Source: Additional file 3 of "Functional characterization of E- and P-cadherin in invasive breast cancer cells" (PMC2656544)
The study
The authors stably transfect the human invasive breast cancer line MDA-MB-231 ("231"), which lacks classical cadherins, with dexamethasone-inducible E-cadherin, P-cadherin or empty vector, and compare cell shape, migration, invasion and gene expression.

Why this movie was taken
It is the P-cadherin condition (label "231_P-Cadh") of a scratch wound-healing assay; companion movies show the empty-vector control and the E-cadherin cells. In this assay cells are grown in 10 nM dexamethasone for 48 h to confluence, then the monolayer is lightly scratched with a 20 µl pipette tip. The movie is a single grey panel of unstained cells filmed by videomicroscopy on a confocal microscope; no fluorescent marker is shown. Yellow lines in the first frame run along the two sides of the cell-free gap; the paper does not explain them, and they are absent from the last frame. Wounds in the assay were followed for up to 24 h, but the frame interval, movie duration and scale are not given.

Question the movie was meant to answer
How do 231 cells expressing P-cadherin move into the wounded area over time?

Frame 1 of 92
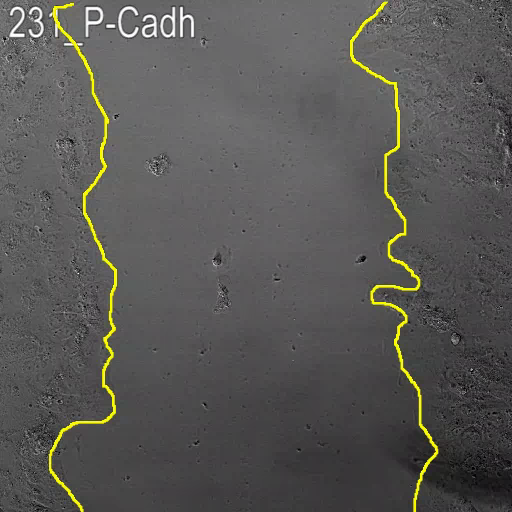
Two sheets of 231 cells face each other across a freshly scratched gap, and their leading cells have just lost the neighbours that crowded them. The parental line is mesenchymal, lacks classical cadherins and normally moves as loosely attached individuals. Here the cells carry dexamethasone-inducible P-cadherin, which should be on after 48 h of hormone, although nothing in this unstained image reports it. In other cells, P-cadherin binds P-cadherin on neighbours in a calcium-dependent way and couples through p120 and β-catenin/α-catenin to actin, so edge cells can pull followers along or be held back by them. A wound frees one side of each edge cell, and Rac-driven actin polymerisation typically pushes a lamellipodium into the space while integrins grip the substrate. The test is whether P-cadherin makes these cells advance as a joined front or still lets them leave singly.

For now, closure has barely begun, if at all. The flat cells are confluent behind both outlined margins, which are jagged, with one narrow tongue projecting from one side, probably left by uneven tearing. The gap is nearly bare: a few granular clumps remain, probably scraped or damaged cells rather than migrants, though a single frame cannot prove that.

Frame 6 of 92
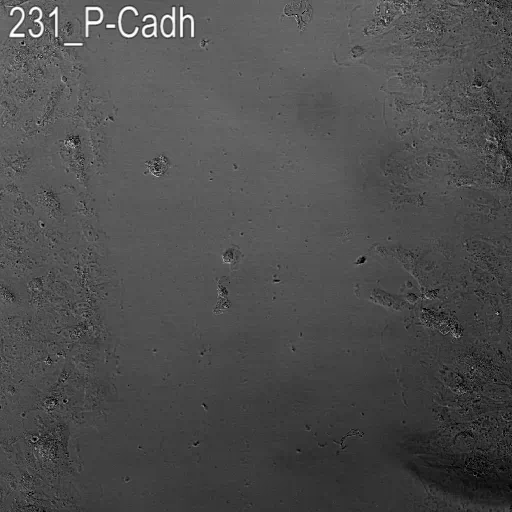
The edge cells have begun to push into the gap by spreading, while their bodies mostly stay with the sheet. On the side with the tongue, thin, smooth-rimmed lamellae now reach slightly past the original margin above and below it. The opposite front advances as a longer, more even edge and gains at least as much, about 3–5% of the gap width. Such flat, organelle-poor extensions fit actin-driven protrusion ahead of the nucleus, before traction brings the body forward.

The tongue looks like a protruding cell: its granular body is better defined and a faint lamella extends from its tip, while rounded material collects at its base. It still appears connected to the sheet, but whether P-cadherin holds it there cannot be read from unstained cells.

I should soften my earlier view of the clumps: one near mid-gap shifts, rounds up and keeps a thin skirt, so it is probably a live cell left by the scratch. Two other bodies appear abruptly in open space, without a path from either edge, and have probably settled from the medium.

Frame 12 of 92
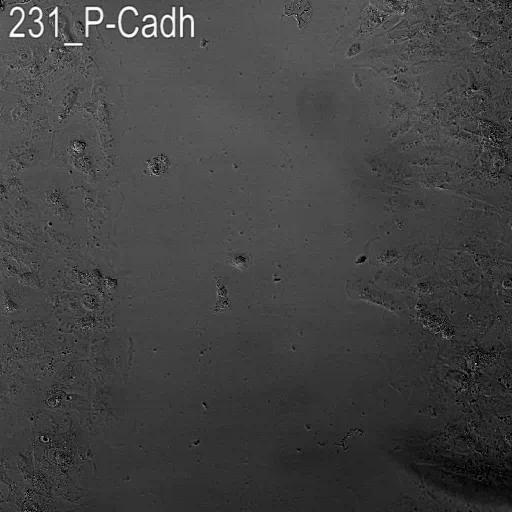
The two fronts are still in the protrusion phase, but cell bodies are now starting to follow. The tongue cell has spread its tip into a broad, thin fan, and just above it a granular body now occupies what was mostly flat lamella. This fits actomyosin traction drawing the organelle-rich part of a cell toward new adhesions. Farther up the same margin, a rounded cell has lengthened into a spindle at the sheet's rim, a shape typical of mesenchymal 231 cells. On the opposite side, granular bodies gather behind the edge and the front moves as a fairly even line, by now about 6% of the original gap width and slightly ahead of the tongue's side.

The tongue's front is thus local and uneven while the opposite one is steadier, and no cell clearly escapes alone; P-cadherin's contribution cannot be judged yet.

The mid-gap cell compacts, elongates and respreads with little net travel, supporting that it is alive. The two settled bodies stay put without spreading, so they are probably dead or damaged.

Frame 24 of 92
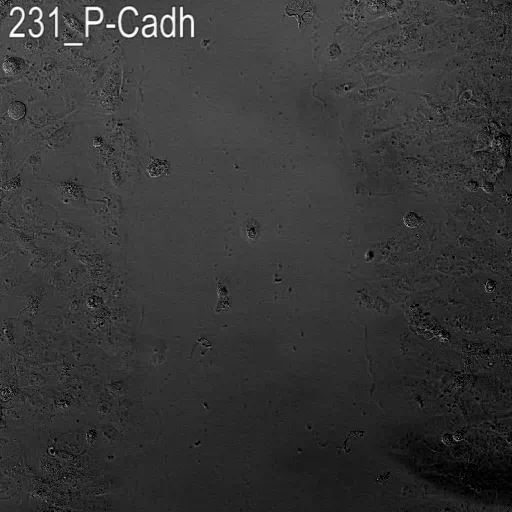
Both sheets are now moving as bodies, not just spreading at their rims: the cells behind each edge drift toward the gap together, farther on the side opposite the tongue. Along that margin, one edge cell first compacts into a dense, raised body, then lengthens and flattens again, while a thin, curved lamella spreads ahead of its neighbours. Granular bodies follow, fitting cycles of contraction, new adhesion and actin-driven protrusion. On the tongue's side, thin lamellar rims extend above and below the former tongue, whose cell has shortened and broadened, so it no longer leads so clearly. The margins advance mostly as continuous but uneven sheets; this is compatible with P-cadherin contacts, though crowding behind could do the same.

The mid-gap cell now clearly travels, but roughly along the wound, rounding and respreading on the way. Isolated cells can therefore move without helping closure directly.

Several smooth, spherical cells have appeared within the sheets. Deep in the tongue's sheet, one such sphere becomes two smaller, equal spheres in a single step at frame 22, the first clear division. Others may be rounding for mitosis too, but detachment or death remains possible.

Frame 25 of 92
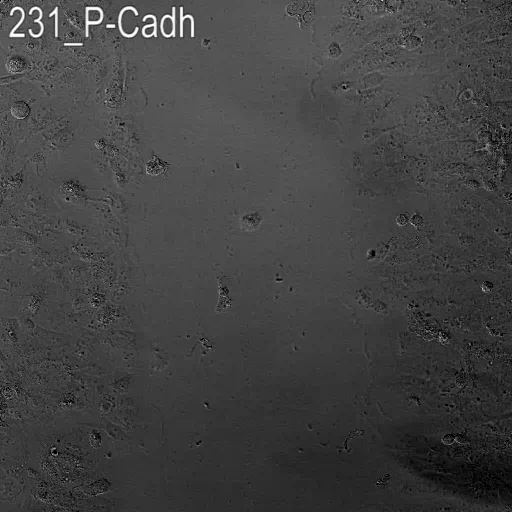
A cell within the tongue's sheet, a short way behind the margin, has divided. In the previous frame it was one large, smooth sphere; now two smaller, equal spheres sit side by side in its place. This fits cytokinesis, in which an actomyosin ring pinches a rounded mitotic cell in two. Deeper in the same sheet, the earlier daughters have become flatter and fainter, as expected of cells regaining adhesion after mitosis. A large sphere in the opposite sheet stays round and undivided, so its fate remains open.

Proliferation therefore accompanies migration here, and could add cells behind the front, but these divisions say nothing about P-cadherin's effect.

The fronts themselves barely move over this single step, with only slight reshaping of their thin rims. The isolated mid-gap cell broadens and shifts a little farther along the wound, continuing its cycle of compaction and spreading.

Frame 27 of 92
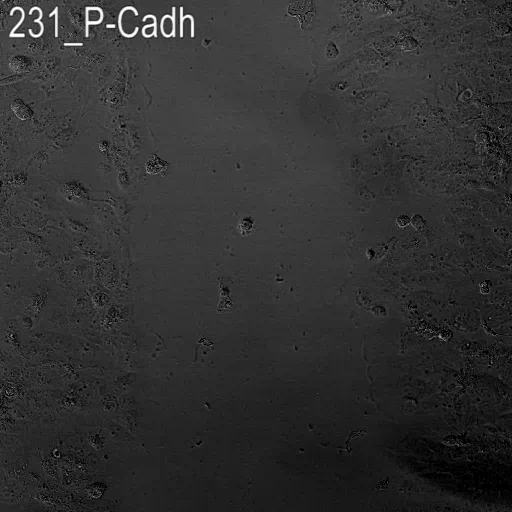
Another division is under way, this time in the sheet opposite the tongue, so the large sphere I left undecided was a mitotic cell. Over two frames it has lengthened and acquired a waist between two similar lobes, fitting anaphase elongation followed by actomyosin ring ingression; the lobes still touch, so separation is not yet evident. Across the gap, in the tongue's sheet, the daughters from the last division remain rounded side by side, while the deeper pair has flattened further, suggesting that readhesion is slower than cleavage. A small round cell in that sheet has also become two-lobed, but division and blebbing cannot be distinguished.

On the side opposite the tongue, the thin lamellar rim has edged slightly outward and shows along more of the margin, while the granular bodies behind barely move: protrusion still precedes body translocation. At the tongue's margin, a small dense body that had lain still in the gap now touches a granular edge cell and has been drawn slightly back with it. The mid-gap cell has contracted again from its spread shape with little net travel. None of this yet isolates P-cadherin's effect.

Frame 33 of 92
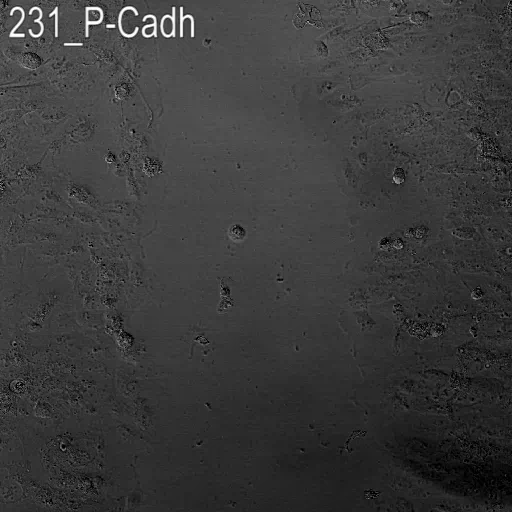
Division and migration now overlap at the margins. The daughters near the tongue's front have lost their spherical shape and lengthened into the sheet, as expected when integrin adhesions re-form after mitosis. The dividing cell across the gap shows two unequal-looking lobes, then flattens until it can no longer be picked out, so readhesion there is faster than I suggested. Just ahead of the first daughters, the edge cell touching the dense body rounds up and ends as two adjoining bodies, both drawn back into the sheet. The cell has probably picked up that body, as non-professional phagocytes can do with dead cells (PMC6796833), so the second body need not be a daughter. The small two-lobed cell deeper in that sheet is single again, which favours blebbing. Nearer the margin another cell rounds into a smooth sphere.

Both fronts still lead with thin lamellae, whose rims have moved farther into the gap, while the former tongue cell hardly advances and its neighbours' protrusions draw level. At the opposite margin, one edge cell compacts into a granular ball, perhaps by actomyosin contraction. The advance remains sheet-like, but P-cadherin's role is unproven.

The mid-gap cell spreads, then rounds into a smoother sphere; this may be another contraction or mitotic entry.

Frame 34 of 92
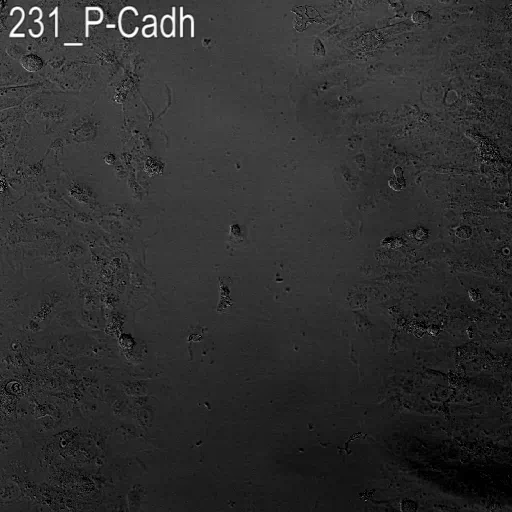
The isolated mid-gap cell has resumed spreading, so the rounding I left open was most likely another contraction rather than mitotic entry. Its smooth sphere is now a smaller, angular body with a thin skirt, and no second cell has appeared.

Near the tongue's margin, the adjoining bodies left by the rounded edge cell have become flatter and their boundary less distinct, as the cell probably spreads again with its captured body. In the same sheet, the cell that had rounded into a smooth sphere a few frames ago now bulges into several unequal lobes. This is blebbing rather than cleavage: contraction probably forces membrane away from the actin cortex. Whether it is dying is unclear. Farther back, an elongated cell has rounded up, possibly to divide.

Across the gap, an edge cell that had been balled up loosens into a longer granular body, while a curved lamellar rim stands out beyond it. Otherwise, both fronts hardly advance in this step: local shape cycles are faster than net closure.

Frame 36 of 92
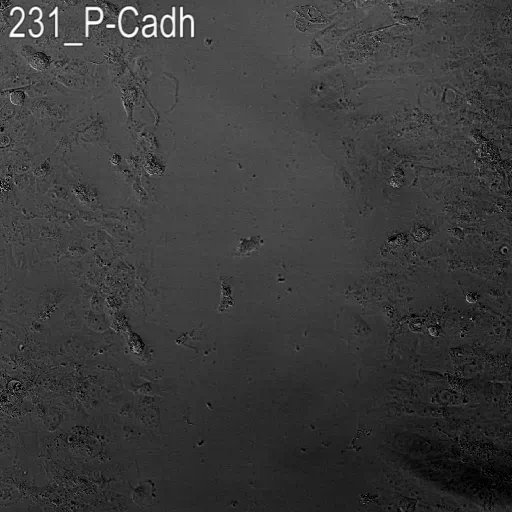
The isolated mid-gap cell converts its respreading into movement: over two frames it goes from compact, to angular, to a flattened body stretched partly across the wound, displaced toward the tongue's front as well as along the gap. Actin-driven protrusion has probably built enough adhesion to pull the body along, and it does so without a neighbour.

In the sheet opposite the tongue, an edge cell draws out into a spindle with a trailing process, and lower on that margin a rounded body lengthens and edges gapward, still in line with the cells behind. Just beyond that body, a settled particle that had lain still in the gap is now being drawn toward the margin. It has probably been reached by a lamella too thin to see and is carried rearward on it. Deeper in this sheet, a smooth sphere appears within one frame, perhaps entering mitosis.

In the tongue's sheet, the lobed cell pulls in most of its bulges, so its blebbing is at least partly reversible. Two rounded cells farther back flatten again without clear daughters, weakening my suggestion that a division was starting there. Neither front gains much ground.

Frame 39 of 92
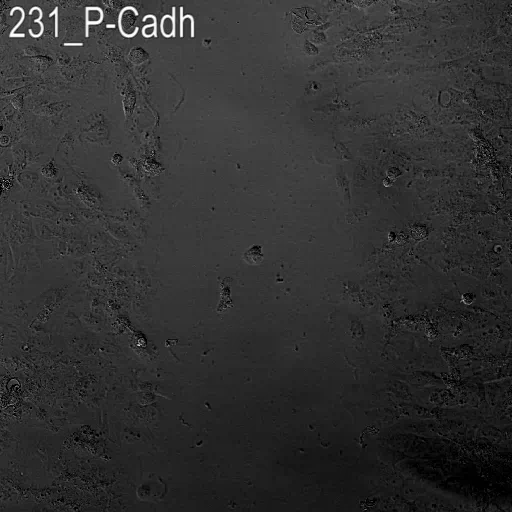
The isolated mid-gap cell has gone through another contraction, undoing the stretched shape I described as movement. It first balls up toward the end nearest the tongue's front, then respreads as a rounded fan in a different direction, with its granular body at one side. It has probably released old adhesions and rebuilt a lamella on a new axis, so its heading is not persistent. The elongated body beside it keeps a thin rim at one end and stays put, suggesting an attached cell.

In the sheet opposite the tongue, two rounded cells flatten without visible daughters, so my suggestion of mitotic entry there is weakened. At that margin another cell rounds up, still tailed by a fine process, while a lower edge cell opens a broad, nearly circular lamella and shifts slightly gapward. The settled particle continues its way toward this margin and now lies close to the edge cells.

Across the gap, the blebbing cell becomes clearly two-lobed, and lower down a granular group resolves into small round bodies, one of them probably the dense body captured earlier. Blebbing or division could explain the rest. Neither front gains much ground, so P-cadherin's role stays unresolved.

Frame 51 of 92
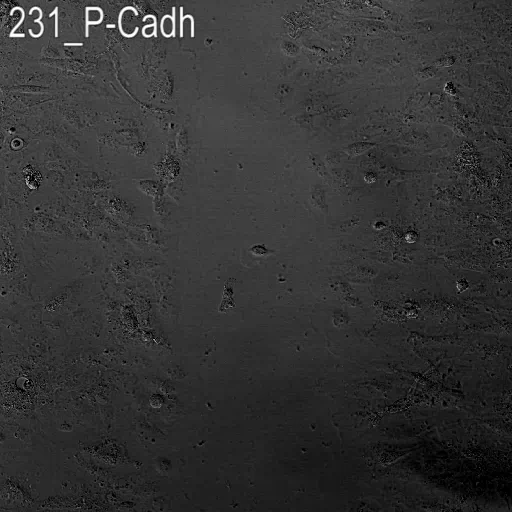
Closure is now plain: cell bodies on both sides have followed their lamellae, leaving a gap about 40–60% of its starting width. Faint nuclei behind the tongue's front shift gapward together, keeping their spacing, and the granular cells of the opposite sheet drift at least as far behind a thin rim. Integrin-based traction probably pulls the edge forward; this coordination is compatible with P-cadherin coupling, but crowding and shared open space could produce it too.

The fronts also sweep up what lies before them. One settled particle is drawn into the sheet opposite the tongue, and another, motionless since early in the movie, is pulled back into the tongue's sheet, probably by rearward flow over the lamella or by uptake.

Division continues: near the upper end of each margin a smooth sphere becomes two smaller bodies. In the sheet opposite the tongue, the granular spindle flattens into a long, narrow cell, so mesenchymal shape persists within the advancing sheet.

The isolated mid-gap cell balls up, stays spherical for several frames, then respreads as one elongated cell with little net travel; no division is visible. Its neighbour stays put.

In the tongue's sheet, the two-lobed cell becomes one sphere and stays round, favouring blebbing. Lower down, the granular group separates into two round bodies, one probably the captured particle.

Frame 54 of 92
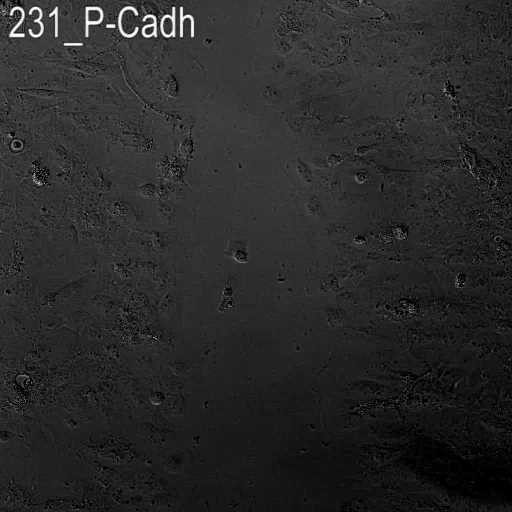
A cell within the tongue's sheet has divided. A spindle lying a short way behind the margin rounds up, becomes two adjoining bodies, then ends as two tapered cells drawing apart roughly along the line toward the wound. This fits cytokinesis followed by quick readhesion, with the daughters crawling in opposite directions, so one is already placed nearer the gap.

That sheet also keeps advancing: its nuclei nearest the wound and the rounded cells behind them all shift gapward, and two leading bodies stand out more distinctly. The opposite margin gains a similar small amount. There, one edge cell condenses into a denser body while keeping fine processes, and another rounds up, then loosens beside a granular neighbour without clear daughters, more like contraction than division.

The isolated mid-gap cell now travels toward the margin opposite the tongue. It extends a broad, thin lamella on that side, with its compact body at the rear, confirming that its heading is not persistent.

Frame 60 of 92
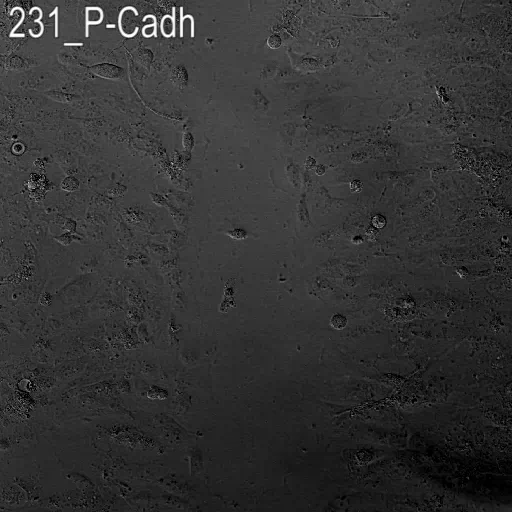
Cell division is now adding cells while the fronts creep forward. In the sheet opposite the tongue, one cell behind the margin stays round for several frames, splits into two adjoining bodies within one frame, and by the next its daughters have begun to taper and flatten. This fits mitotic rounding followed by cytokinesis, with cleavage faster than the rounded phase before it. Other rounded cells are less clear. Lower in that sheet, a body that has already been round for many frames becomes two-lobed. Across the gap, a daughter of the recent division rounds up again beside the leading cells and then shows two small bodies. A cell born only a few frames ago is unlikely to be dividing already, so blebbing explains it better. Several new spheres in the tongue's sheet may be entering mitosis.

At the margin opposite the tongue, the edge cell I read as contracting becomes two bodies in tandem, so division there should be reconsidered.

In the tongue's front, leading cells edge gapward behind a thin lamella, and the opposite margin moves on more slowly.

The isolated mid-gap cell spreads, then contracts into a compact spindle farther along the wound, abandoning its approach to the margin. P-cadherin's contribution remains untested here.

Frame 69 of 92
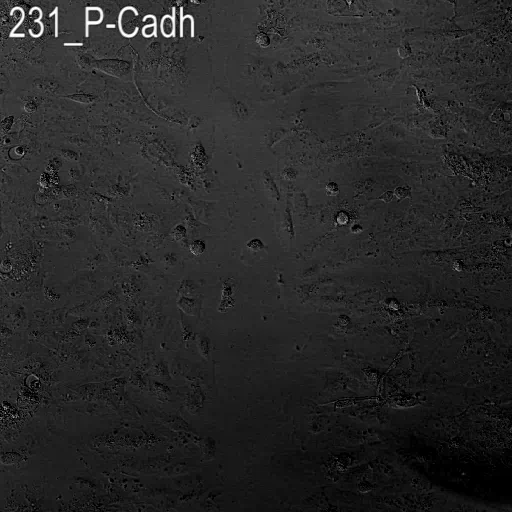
Both sheets keep closing the gap, and division feeds cells into the margins as they move. At the margin opposite the tongue, a flat edge cell rounds up, splits within one frame, and its daughters separate obliquely, one ending nearer the open space. In the tongue's sheet, two cells near the upper margin also cleave within a step of each other, one sphere lower down becomes a pair and then flattens until only one body is clear, and a spread cell deeper in contracts, becomes two-lobed and tapers, probably another division.

The tongue's front carries its faint nuclei gapward, while its two leading cells narrow into spindles lying largely along the wound. They are moving forward without simply pointing into the gap, perhaps because neighbours or their own actin cables constrain them. The opposite margin advances as well.

The paired small bodies near the tongue's front close up into one round cell, as blebbing would. Another cell there, round since its blebbing earlier, never respreads and is carried gapward with the sheet, so it is probably dead or dying. The isolated mid-gap cell reorients and heads back toward the tongue's front. P-cadherin's role remains unresolved.

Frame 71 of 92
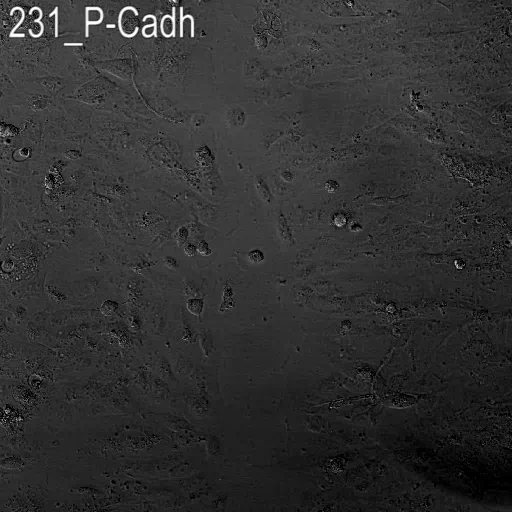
A newborn cell at the margin opposite the tongue changes from one smooth sphere to two touching lobes in a single frame. It is one of the daughters of the division just seen there, only about six frames old, so a second normal division is very unlikely; blebbing or late cortical contraction fits better. Behind that margin, a flatter cell draws up into a sphere and may be entering mitosis, while an edge cell rounds partly but keeps a tapered tail, so contraction is as likely there. Farther up in the same sheet, a spindle spreads into a broad, thin triangle, probably as new protrusions gain adhesion.

In the tongue's sheet, two tapered bodies flatten into one faint spindle, either daughters readhering or a single cell relaxing. Its two leading cells broaden and shift gapward, so their narrow shape was transient.

The isolated mid-gap cell rounds again, with its thin lamella now toward the margin opposite the tongue. Overall closure is slight, and P-cadherin's effect remains unresolved.

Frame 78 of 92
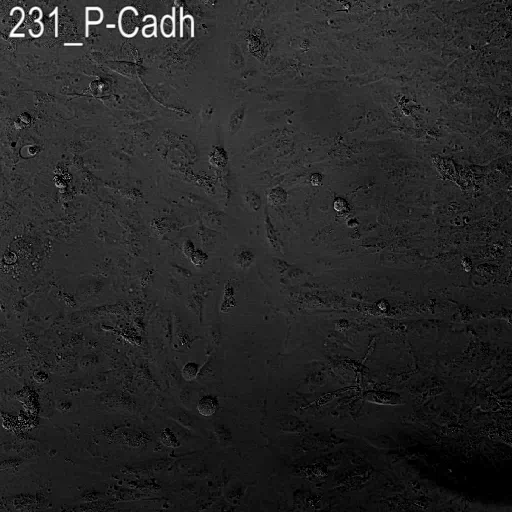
Mitotic rounding is frequent in the sheet opposite the tongue while both fronts converge. The flat cell that drew up into a sphere behind the margin now gives two tapered bodies, a completed division. Beside the broad triangular cell, a flat spindle pulls up into a large sphere, leaving thin processes that look like retraction fibres. It stays round for several frames, turns irregular, then becomes a refractile body without clear daughters; late cleavage, blebbing or death are all possible. Deeper in, a small cell rounds, lengthens, becomes two bodies and flattens, probably another division. Two large spheres also form in or near the lower margin, one still tethered by a process, perhaps entering mitosis.

The two-lobed newborn cell closes up beside its sister into one lobed mass, supporting blebbing rather than a new division.

The tongue's leading cells shift gapward and the opposite edge cells advance, leaving the upper gap near a tenth of its starting width, while the lower part still has about a quarter. The isolated cell flattens and drifts toward the margin opposite the tongue. Convergence is visible, but whether P-cadherin will seal contacts is not.

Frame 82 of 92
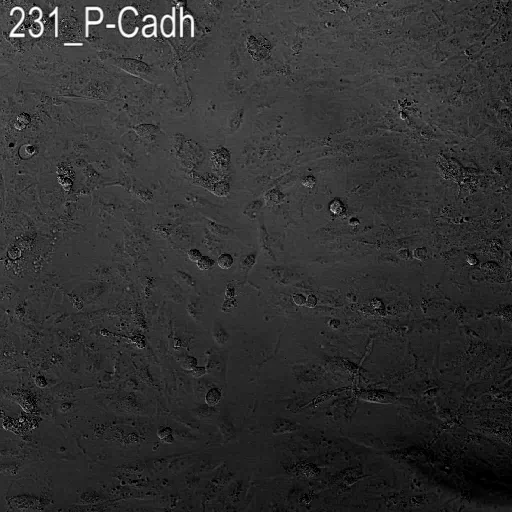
Mitosis is now the busiest process at both margins, while the fronts themselves gain little ground. Near the tongue's front, a rounded cell stays spherical and then becomes two equal spheres within one frame, a clear cytokinesis. Deeper in that sheet another equal pair appears, probably also daughters. Across the gap, the large lower sphere splits early; one body then fades into the sheet while the other stays round, so the daughters seem to readhere out of step. The tethered sphere beside it ends two-lobed, probably cleaving.

The refractile cell I thought might be dying shrinks from view into the layer, so respreading is more likely than death, though it is not proved. The lobed mass at the margin opposite the tongue again looks like two touching spheres. These cells have stayed round long after the division there, unlike daughters that flatten within a few frames, so they may be slow to readhere or damaged. A third sphere beside them appears within one frame with no visible origin.

The triangular cell narrows into a spindle, and the isolated cell contracts, keeping a fine process. P-cadherin's role remains unresolved.

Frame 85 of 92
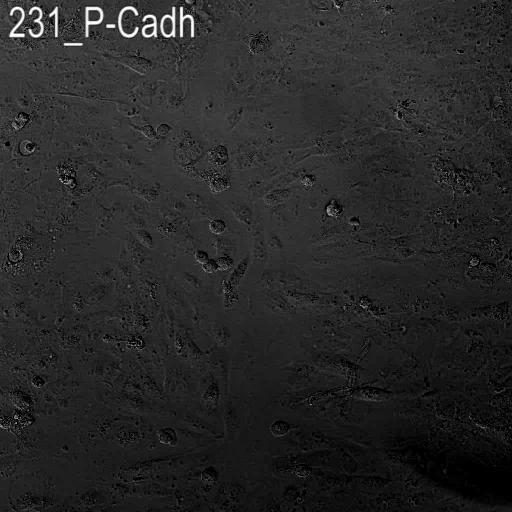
Division now gives way to readhesion in several cells at both fronts. At the margin opposite the tongue, the third sphere beside the touching bodies becomes two-lobed within one frame, but the lobes then merge into one irregular outline, so this looks like blebbing or a furrow that did not complete rather than a proven division. Just above them, a flat spindle rounds into a sphere, probably entering mitosis, and higher in that sheet another sphere becomes two bodies. A leading cell low on the tongue's margin rounds too.

At the tongue's front, a granular round cell becomes two equal spheres in one step, then flattens into one elongated outline. The earlier equal pairs there also sink into the sheet, and the late-rounded daughter across the gap flattens, supporting out-of-step readhesion. Rebuilt integrin adhesions probably return these cells to the migrating layer.

The isolated cell rounds, then stretches into a spindle between its stationary neighbour and the tongue's front, helping bridge the narrow middle gap. The lower gap stays open. Apparent contact does not show that P-cadherin junctions have formed.

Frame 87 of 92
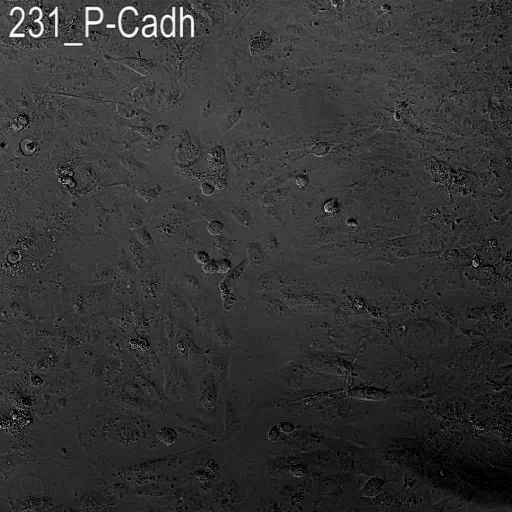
Division continues at both margins while closure almost pauses. The leading cell that had rounded low on the tongue's margin is now two adjoining, similar bodies at the gap's edge, so its rounding was mitotic and cleavage again took no more than two frames. In the sheet opposite the tongue, the granular margin cell gives way to two smooth, touching bodies, probably daughters. A pair higher in that sheet has tapered and flattened, as expected when integrin adhesions re-form.

Below these, the irregular body in the touching cluster is smooth, single and round again, so its two lobes were not lasting daughters and it has not spread. The sphere above it remains undivided. A spindle within the tongue's sheet rounds up but keeps long processes at both ends, probably retraction fibres of early mitosis.

The isolated cell stays stretched, its tip now meeting an oval leading cell of the tongue's front. They touch or overlap, but a P-cadherin junction cannot be inferred. The lower gap remains open.

